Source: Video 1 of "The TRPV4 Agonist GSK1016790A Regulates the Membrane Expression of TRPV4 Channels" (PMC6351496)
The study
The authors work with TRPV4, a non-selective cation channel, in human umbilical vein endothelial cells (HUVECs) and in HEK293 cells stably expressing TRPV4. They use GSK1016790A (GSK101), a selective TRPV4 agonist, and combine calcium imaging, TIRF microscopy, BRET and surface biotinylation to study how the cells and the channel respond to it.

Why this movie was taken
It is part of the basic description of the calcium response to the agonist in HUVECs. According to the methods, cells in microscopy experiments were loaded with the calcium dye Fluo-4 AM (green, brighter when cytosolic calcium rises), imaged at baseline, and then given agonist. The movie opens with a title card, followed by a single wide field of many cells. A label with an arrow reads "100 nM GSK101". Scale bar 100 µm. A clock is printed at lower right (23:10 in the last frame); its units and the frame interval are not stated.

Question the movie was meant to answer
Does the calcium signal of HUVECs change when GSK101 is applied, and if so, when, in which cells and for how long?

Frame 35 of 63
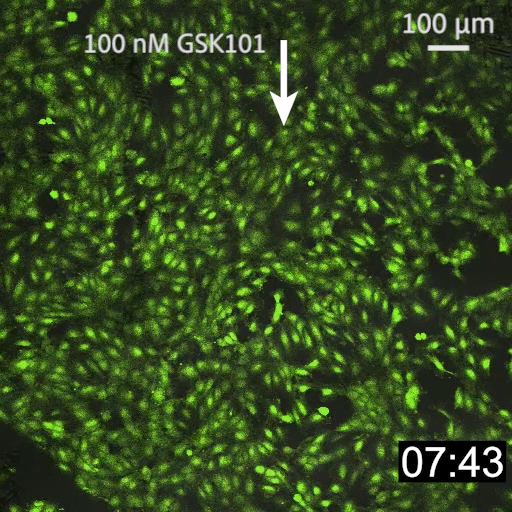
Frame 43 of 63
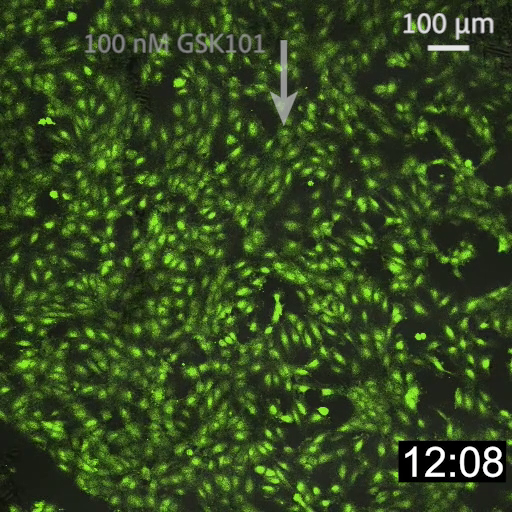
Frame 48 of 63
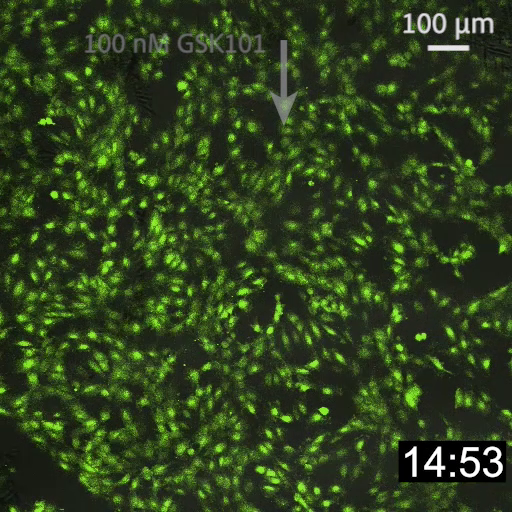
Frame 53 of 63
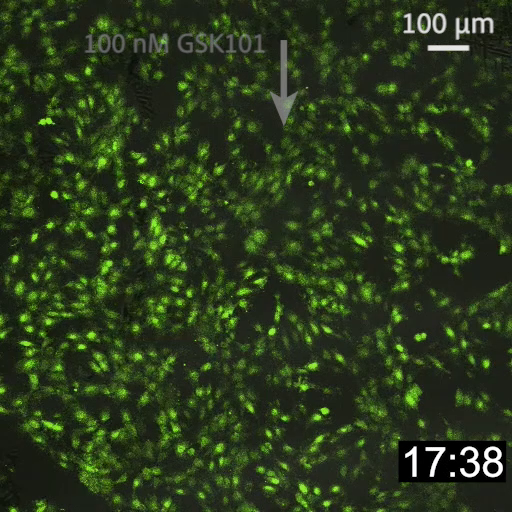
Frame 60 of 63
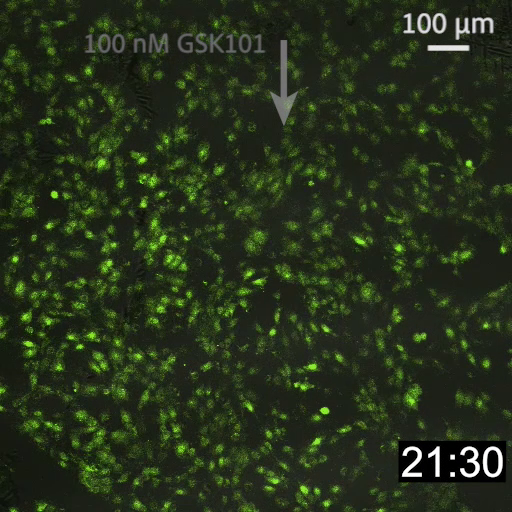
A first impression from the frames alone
Endothelial sheet gives way almost together about ten and a half minutes after agonist, while cell centres are still bright. The frames show a nearly continuous sheet at 12:08, darker spaces in many places by 13:14, and clumps and strands by 14:53. Calcium had been on its plateau since about 05:00, so the retraction does not follow the calcium level directly. The long delay and near-common onset suggest a threshold: contractile tension or junction weakening may build until the connected sheet fails, with one failure loading its neighbours. Calcium-dependent myosin activation is established in endothelium, but its role here is inferred. A disturbance of the dish or a focus step at that moment is a competing explanation, because the change is so abrupt.

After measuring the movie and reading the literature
Sudden cell-sheet collapse is probably a movie-timing artefact
Vessel-lining cells given a TRPV4-opening drug do pull apart in this one field, but the apparently sudden, delayed collapse most likely appears because the movie switches from closely spaced to widely spaced pictures while its clock assumes even spacing.

This concerns one movie of one field, without raw timestamps or a vehicle or blocker control. The cause of retraction is untested, and the timing argument is an inference from the pixels and the paper's own supplement.

Umbilical vein endothelial cells brighten soon after the TRPV4 agonist and later draw in, leaving dark spaces. The retraction is seen: by frame 48 dark area has grown in 131 of 145 image blocks, and by frames 48-50 41 of 145 have moved more than a pixel. The first reader was right that the picture changes abruptly between frames 44 and 45: median motion triples, and the signal, flat for 17 frames, starts to fall. Focus is unchanged; the common shift is a quarter pixel.

A sheet that holds for ten minutes and then fails together is not supported. It was already moving: motion in frames 30-43 points the same general way as motion across the step in 118 of 145 blocks (72 by chance, at most 92), and in 40 of the 45 faster blocks. One step after frame 44 changes the image as much as ten frames before. Cell movement and dye signal changing pace at the same frame suggests a change of time base.

The supplement agrees. Its mean calcium trace peaks near 180 s and declines smoothly, with no nine-minute plateau. The movie's decline fits it with frame 44 at about 140-190 s and later steps of 50-66 s, depending on background (RMS 0.009-0.055); the printed clock misses (0.18-0.21). A still stamped 494 s already shows the retracted sheet, resembling frames 49-52 by eye, which the clock places after 927 s. The clock's 33.1 s step is 1390 s divided by 42.

Some measurements do not fit neatly. The supplement's stamps do not share one zero, and three are spaced like the clock. The shape of the decline alone does not reject the clock. Two background choices fit best with an end near 1110-1206 s, short of 1390 s. Dark area grows 11-16 times faster per frame after the step, at or above the 6-12 expected, so modest true acceleration remains possible.

If the inference holds, retraction begins within minutes of agonist and proceeds while calcium declines, so its claimed independence of calcium loses its basis. Such retraction is expected: TRPV4-dependent HUVEC gaps were filmed within 20 min of Yoda1 (PMC7948745), and GSK101 lowers HUVEC resistance within 30 min (PMC7845413). The useful message is a caution: do not read delays from this clock.

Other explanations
Threshold mechanical failure of the connected sheet at about 10.5 min (about 5%). For: abrupt and widespread on screen (94 of 145 blocks open further at one step); 27 of 145 blocks do not share the earlier direction; growth per frame is at the top of what sampling predicts. Against: earlier motion in the same places, the signal decline starting at the identical frame, and no plateau to 12:41 in the published traces.

Unlabelled buffer change or pause between files at frame 44 (about 6%). For: block lengths of 5, 19 and 19 frames, a background step at frame 26 (21 to 28), and the 0.25 px shift. Against: a single gap would not keep all later steps large, no addition is marked, and panel d plus the graph need a longer interval. A file boundary together with slower sampling is part of the main explanation.

Focus step or stage jolt as main cause (about 2%). For: 0.25 px common shift. Against: sharpness unchanged, lasting local displacement.

Dimming mimicking gaps: contributes to dark-area numbers, but cannot move cells.

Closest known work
Nearest: PMC7948745 (opened). In HUVECs, 10 µM Yoda1 causes cell retraction and paracellular gaps in live DIC within 20 min, prevented by the TRPV4 blocker HC067; 50 nM GSK101 gives a rapid calcium rise then decline. Same: HUVEC sheet, TRPV4-dependent gaps over minutes. Differs: triggered through Piezo1.
PMC7845413 (opened): 30 nM GSK101 lowers HUVEC monolayer resistance in under 30 min, partly reversible, blocked by HC067047; detachment, stress fibres and VE-cadherin loss at 24 h. Same agonist and cell. Differs: impedance and fixed images. It cites Willette 2008 and Thorneloe 2012 (not opened).
PMC10717653 (search abstract only): thrombin lowers endothelial resistance with myosin phosphorylation by 3 min; different agonist and cell.
Left as new: only a live wide-field view of GSK101-treated HUVECs drawing apart, uncontrolled and with unreliable times.

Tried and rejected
Focus step or jolt as main cause: 0.25 px, sharpness flat. Saturation and repeated frames: none relevant. Missing clock stamps: stamps run evenly at 32-34 s, so the clock shows no gap. Pure dimming: cells move. Single hidden gap: later steps stay large. First curve fit at grid edge: repeated wider with four backgrounds. Video 4 as control: wrong sample. A map of failure fronts was not made.

